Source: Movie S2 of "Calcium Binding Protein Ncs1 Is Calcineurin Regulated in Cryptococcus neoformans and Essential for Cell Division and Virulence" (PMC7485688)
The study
The authors identify the gene for neuronal calcium sensor 1 (NCS1) in the pathogenic budding yeast C. neoformans, and use a deletion mutant (ncs1Δ) to test its role in calcium homeostasis, growth, stress tolerance and virulence.

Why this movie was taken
To follow budding in living ncs1Δ cells; a companion movie (Movie S1) shows the wild type. Cells were grown overnight, washed, and placed in rich medium (YPD, pH 7.45) on a glass-bottom dish coated with poly-L-lysine and monoclonal antibody 18B7, in a chamber at 37°C with 5% CO2. Single panel, greyscale transmitted light (DIC) on a confocal microscope; no fluorescent marker. The cells were not synchronised. The paper gives one image every 30 s and 16 h of incubation; the exact span of this file is not stated, many of its frames are repeats, and no clock or scale bar is visible in the first and last frames.

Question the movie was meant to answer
When do buds appear on ncs1Δ mother cells, and what happens to mother and daughter cells afterwards?

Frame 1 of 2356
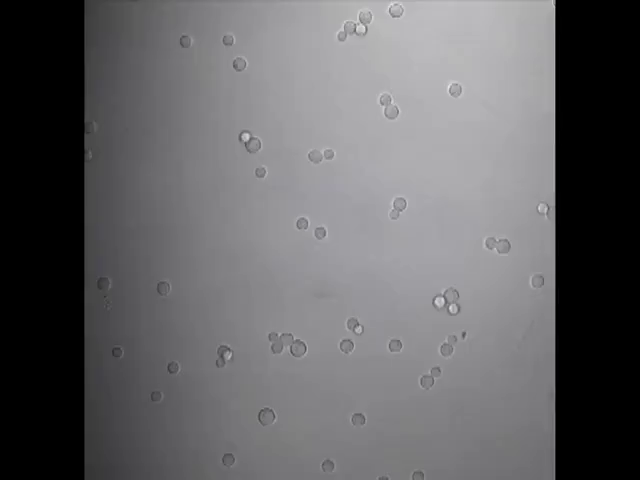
These are ncs1Δ cells of *Cryptococcus neoformans*, round yeasts with a chitin-rich wall and a polysaccharide capsule that this unlabelled DIC view does not resolve. Antibody 18B7 binds the capsule's glucuronoxylomannan, so together with poly-L-lysine it should tether the mother cells while they grow. To divide, a yeast chooses a site, loosens its wall there and directs secretion into a bud; a nucleus enters, a septum closes the neck, and the daughter separates. Ncs1 belongs to a family of EF-hand calcium sensors. In *Saccharomyces* its relative Frq1 activates the PI 4-kinase Pik1, which supports Golgi secretion, and in *C. neoformans* calcium signalling through calcineurin is needed for growth at 37°C. Losing Ncs1 could therefore plausibly affect when buds emerge, how they grow or how they detach; the movie tests this in fresh rich medium.

At the start the population is sparse and mixed, as expected without synchronisation. Many cells are single and show no resolvable bud, while several larger cells touch a smaller partner. Those pairs may be mothers with attached buds, daughters already septated but not released, or settled neighbours; one frame cannot say. The very bright cells probably lie above the focal plane, so brightness is not evidence of death.

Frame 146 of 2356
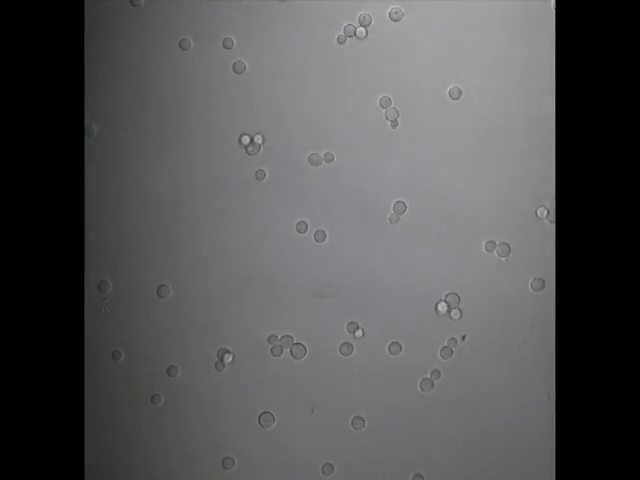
A few ncs1Δ mothers have now started new buds, so losing Ncs1 does not abolish bud emergence at 37°C. One large mother that already had a bright partner put out a second bright bud beside it, visible by about frame 73 and now more than half her width. Another budded at the pole opposite her partner, from about frame 122, and a third shows only a tiny bud now. The mothers' own size barely changes, as expected if secretion and wall synthesis are directed into the bud.

These mothers kept their older partners. Because a yeast normally builds one bud per cycle, those partners are probably finished daughters still stuck on by wall or capsule, or settled neighbours, rather than growing buds.

Most single cells still show no bud. They may be small daughters reaching size, cells leaving overnight stationary phase, or cells delayed by the mutation; only the wild-type movie can separate a mutant delay from normal lag.

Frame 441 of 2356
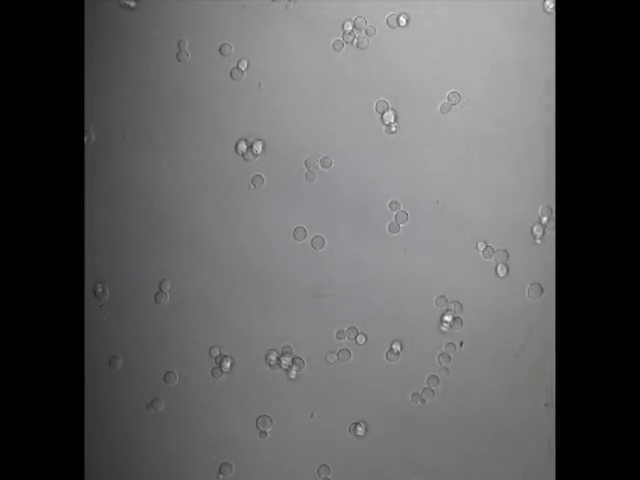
Budding has now spread through most of the ncs1Δ population: about 11 of 18 followable cells that began as singles carry a bud, so for them the earlier pause was a delay rather than an arrest. Each bud grows quickly and then slows: a lone mother near the upper three-cell chain shows a tiny bud by about frame 217 that nears its final size, still smaller than her, by about 343. This fits secretion focused on the bud, then a slowdown as the cell probably moves into mitosis and septation, which DIC cannot show.

Several small singles visibly enlarged first; one has only a tiny bud now, and others none, as expected of daughters reaching a size threshold. Size is not the whole explanation, because the largest single cell budded only around frame 365 and another large one still has no clear bud.

Finished-looking buds stay beside their mothers. One older partner began its own bud by about frame 293 while still touching a budding mother, supporting the view that such partners are complete cells. Whether this sticking reflects poor separation or simple adhesion remains open.

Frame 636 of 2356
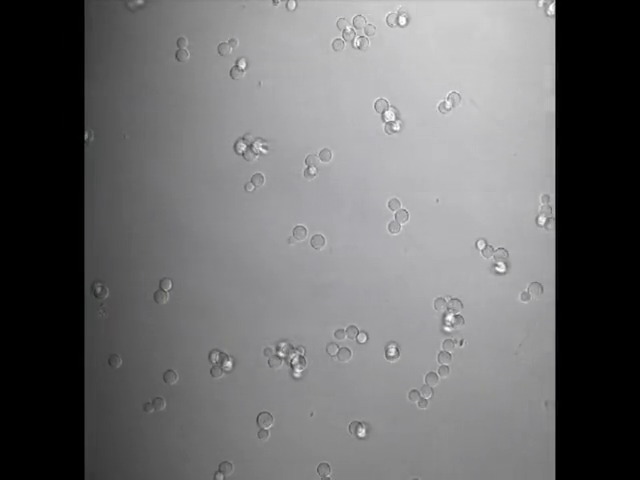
The *ncs1Δ* population keeps budding: late starters join in, and buds begun earlier fill out. The large single cell noted as unbudded, near the right edge, shows a bud by about frame 473, now more than half her width, so she too was delayed, not arrested. One of two neighbouring large cells also has a small bud, begun by about 493; the other has none, nor do two smaller singles, so similar size does not guarantee similar timing.

Fresh buds also appear where two established cells meet, in the upper pair and probably in a triplet. This suggests repeated budding near an old division site, though which cell owns each bud is unclear.

Most daughters remain in contact, but adhesion is not absolute. Near the edge, a bright cell carrying a small bud left its group abruptly between frames 441 and 449, probably by detaching. In the upper cluster, a bright partner came into focus beside its neighbours by frame 539, confirming that brightness can reflect height. Release is therefore possible, but these contacts cannot show whether septation is slow.

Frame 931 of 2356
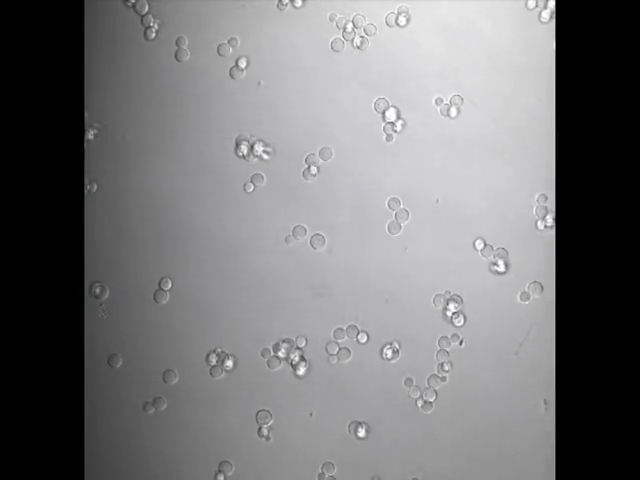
The *ncs1Δ* population is now dividing repeatedly but unevenly, as several attached partners start buds of their own. In the upper pair, the smaller cell buds on its outer side by about frame 709, and that bud is now about half her width. The bright bud noted earlier at their junction has filled out, so it is probably the larger cell's daughter. The lowest cell of the upper chain buds from about frame 833, and cells in the upper cluster and the long chain also bud. A partner below a large mother seems to carry a tiny bud too. Such partners are probably complete cells with their own nuclei, held on by wall or capsule.

Other cells barely progress. Two smaller singles and one large cell stay unbudded, and the large cell's neighbour enlarges her bud only slowly. Several mother–daughter pairs and one triplet start nothing new. Delay therefore differs between cells; whether loss of Ncs1 lengthens it needs the wild type. The group at the upper edge drifted in, so it is not new growth.

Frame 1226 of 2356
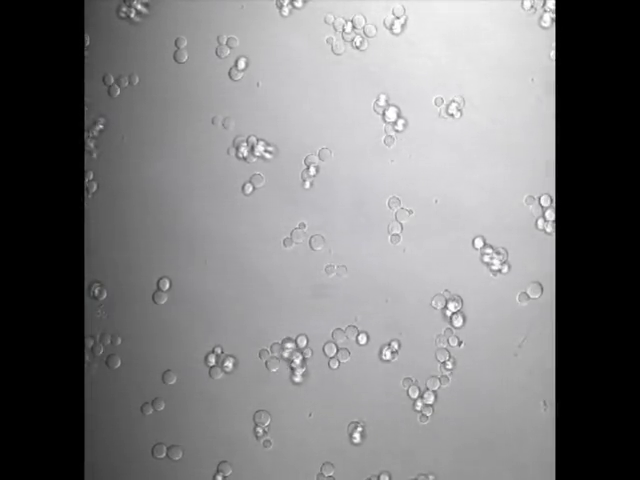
The *ncs1Δ* mothers are now re-entering the cycle with their previous daughters still attached. The large mother whose bud grew slowly has started a second bud at another site by about frame 1153, some 650 frames after her first. Her first bud, still much smaller than she is, is therefore probably a complete daughter, and the division was unequal. In the central triplet the lowest cell buds by about frame 981, its bud nears final size about 170 frames later, and the middle cell now carries a tiny bud. That triplet was paused, not arrested. The lowest cell of the long chain also buds, as does an upper pair, probably at its junction.

The large cell beside the twice-budded mother still shows no bud, nor do two smaller singles; she nonetheless keeps enlarging, so growth without budding continues in her. Several pairs also remain unchanged, so restart times vary widely even in shared medium.

Several pairs and small groups arrived already formed, and one new pair shifted between frames before resting, so they drifted in and settled. Their arrival adds cells without local division, and suggests mother–daughter contacts can survive movement through the medium.

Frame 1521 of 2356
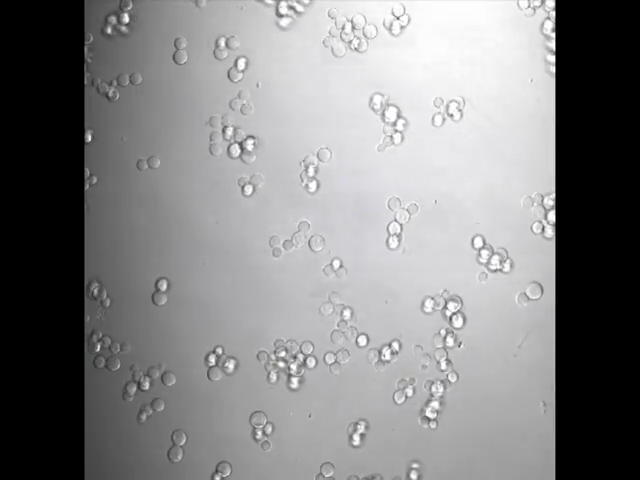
The *ncs1Δ* cells go on completing buds and restarting, while the loose links inside clusters begin to give way. In the central triplet, the middle cell's tiny bud grows quickly to about frame 1373 and is now near final size, repeating the fast-then-slow pattern. The twice-budded mother's second bud also fills out. A paused pair shows a third cell by about frame 1377, and a small pair that drifted in earlier makes a bright bud at its junction, clear by about frame 1301, so settled arrivals are viable.

The long chain splits between about frames 1373 and 1397. In a neighbouring group, one cell slides across its partners by about 1425, leaves by 1441 and settles beside another pair, opening the gap seen by 1472. Some contacts are therefore weak adhesions or completed divisions, probably pried apart by growth or flow.

The large cell beside the twice-budded mother remains unbudded, and several pairs are unchanged. The two cells now beside that mother's first bud drifted in, as did those near the large lower single, so cell number overstates local division.

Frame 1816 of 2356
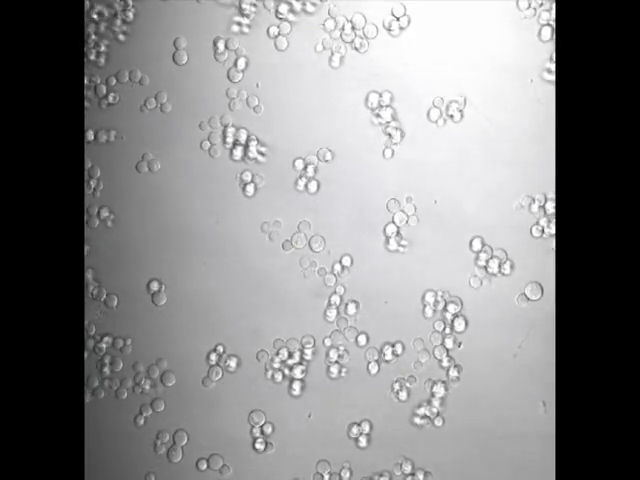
Repeated cycles are now building branching *ncs1Δ* groups, because mothers and attached daughters bud independently. In the central triplet, a second bud appears beside the middle cell by about frame 1597 and nears full size; it is probably hers, though it also touches her previous daughter. That daughter starts a bud on her outer side only by about frame 1745. Mother before daughter fits a small newborn needing to grow before Start, as in other budding yeasts. The attached daughter's own bud also argues that she is a complete cell, although a retained wall connection remains possible.

A long-paused pair near the left edge shows a third cell at its junction, a small knob from about frame 1619 and clear by 1745, so it was delayed, not arrested. The large cell beside the twice-budded mother and several pairs still start nothing clear.

The two arrivals touching that mother's first bud left together between about frames 1701 and 1721, so such contacts can be reversible adhesion. Many more cells have drifted in, and crowded clusters probably extend above focus, making cell counts unreliable.

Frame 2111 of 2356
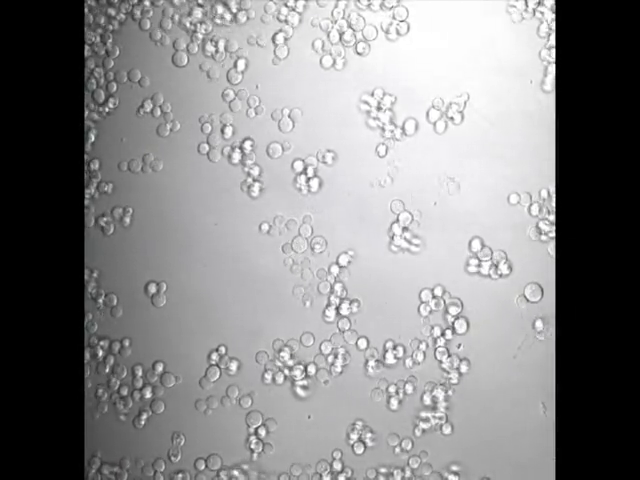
Attached daughters of *ncs1Δ* mothers keep becoming mothers, and two cells that had never visibly budded now appear to start. The twice-budded mother's second daughter shows a small bud on her outer side by about frame 2001. That supports her being a complete cell, although newcomers settling nearby leave some doubt. One of the two small singles followed from the start, now large, carries a tiny bud from about frame 1965. In the large cell beside the twice-budded mother, a bright spot grows at one edge of the cell from about frame 1905; an earlier single looked like this when its bud emerged above the focal plane, so this is probably a bud too. In the long-paused pair near the left edge, the third cell only enlarges. The very large mother near the right edge, with one small partner, starts nothing.

One large pair at the lower left behaves differently: between about frames 1853 and 1861 both cells turn granular together, then shrink into narrow, dense outlines and stay so. This abrupt change suggests loss of turgor or membrane integrity and probable death, which DIC cannot confirm.

The bright stack in the upper-left part of the field breaks up in steps between about 1817 and 1885, consistent with weak adhesion, while continuing arrivals inflate cell number.

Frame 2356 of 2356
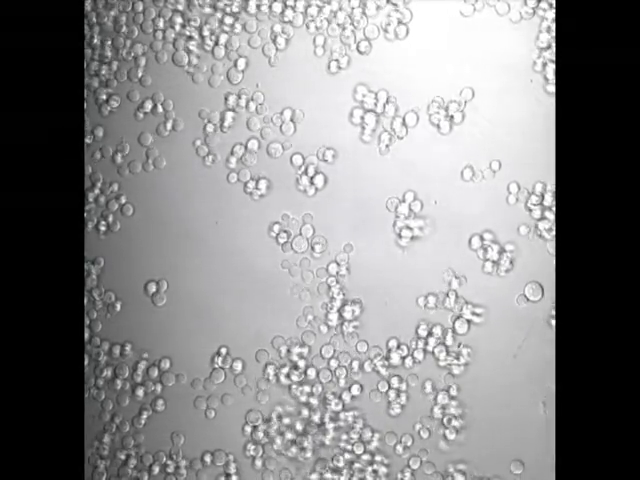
The *ncs1Δ* cells still bud and enlarge their daughters at the end, but the sharpest rise in cell number is not division. A dense, out-of-focus mass enters among the lower groups from the lower edge of the field at about frames 2137 to 2145, far too fast for budding, then spreads and settles; it is a loosely adherent aggregate that drifted in.

Local growth shows best in isolated cells. The former single at the lower left has a bud that is now more than half her width, and a small bud at the outer tip of an upper-right group has become a nearly full-sized round cell. The second daughter of the twice-budded mother keeps her bud, which enlarges only modestly.

In the large cell beside that mother, the bright spot brightens and bulges past her outline from about frame 2153, as expected of a bud growing partly above focus. She was therefore probably delayed for most of the movie rather than arrested. The very large mother near the right edge makes no visible second bud, so her arrest or very long delay lasts to the end. Overall, losing Ncs1 blocks neither budding nor daughters' own cycles; whether it delays emergence or slows release needs the wild-type movie.

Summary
*C. neoformans* divides by directing secretion and wall synthesis into one bud; the nucleus moves into it to divide (PMC6392335), and a septum then seals the neck. Here *ncs1Δ* cells ran this programme repeatedly but unevenly. Times are frame numbers, because repeated frames prevent reliable conversion to minutes.

The sparse, unsynchronised cells included many apparently unbudded singles. New buds appeared by about frame 73, at first only on mothers with partners, and about 11 of 18 followed singles had budded by 441. Individual buds grew quickly, then slowed, often nearing final size within 100–200 frames. Several small singles enlarged first, consistent with a size requirement.

Attached partners made their own buds from about 293, and by 1153 a followed mother had started a second bud beside her first. Repeated cycles built branching groups by 1816. Some groups split, so cohesion was limited. A few cells started nothing for very long periods. Arriving cells and a dense aggregate, which entered at about 2137–2145, inflated the final crowding, so cell number does not measure division.

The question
The movie answers partly. New buds emerge from about frame 73, in many singles between 161 and 441, and in late starters at 473–493; one followed single budded only by about 1965. Afterwards, many daughters stay touching their mothers. Mothers bud again (1153, 1597), and attached daughters become mothers (293, 709, 1745, probably 2001). Frames 441, 1226 and 1816 show this best.

Loss of Ncs1 therefore blocks neither budding nor a daughter's own cycle. The wild-type movie suggests that it slows both emergence and the return to budding. About 19 of 30 wild-type singles had budded by frame 142, against none of 18 mutant singles by 146, and followed wild-type mothers rebudded after about 90–120 frames, against roughly 345–655 in three mutant cases. If both files spanned equal time, wild-type frames would stretch 1.7-fold, which is too little to remove either gap, but the real clocks are unknown. Slower release is not shown: wild-type daughters also stay touching for long periods, though some pairs part. Septum markers would be needed.

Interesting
Growth can continue without matching division. Two neighbouring singles enlarge similarly by 441; one buds by 493 and 1153, while the other reaches about 1.6 times her starting diameter before a probable bud rises out of focus from 1905–2153. A cell near the right edge buds by 473, then enlarges without a second bud to the end. This could mean a long cell-cycle pause: wild-type *C. neoformans* leaving rich growth can hold unbudded with replicated DNA (PMC8510536). The pattern is clear, its cause unknown. Test with DNA and bud-neck markers in wild type, mutant and complemented strains.

Contacts persist but are breakable: a budding cell leaves its group at 441–449, a chain splits between 1373 and 1397, and arrivals leave between 1701 and 1721. Capsule or wall adhesion is likely, and released 18B7 might contribute by crosslinking capsules; incomplete septation remains possible for some pairs. Test without antibody, in acapsular cells, and with chitin staining of septa.

One large lower-left pair turns granular and collapses from about 1853–1861, probably dying. Such near-simultaneous collapse could reflect shared damage or linked cytoplasm. Confidence is low from one pair; test with a viability dye, calcium reporter and osmotic support.

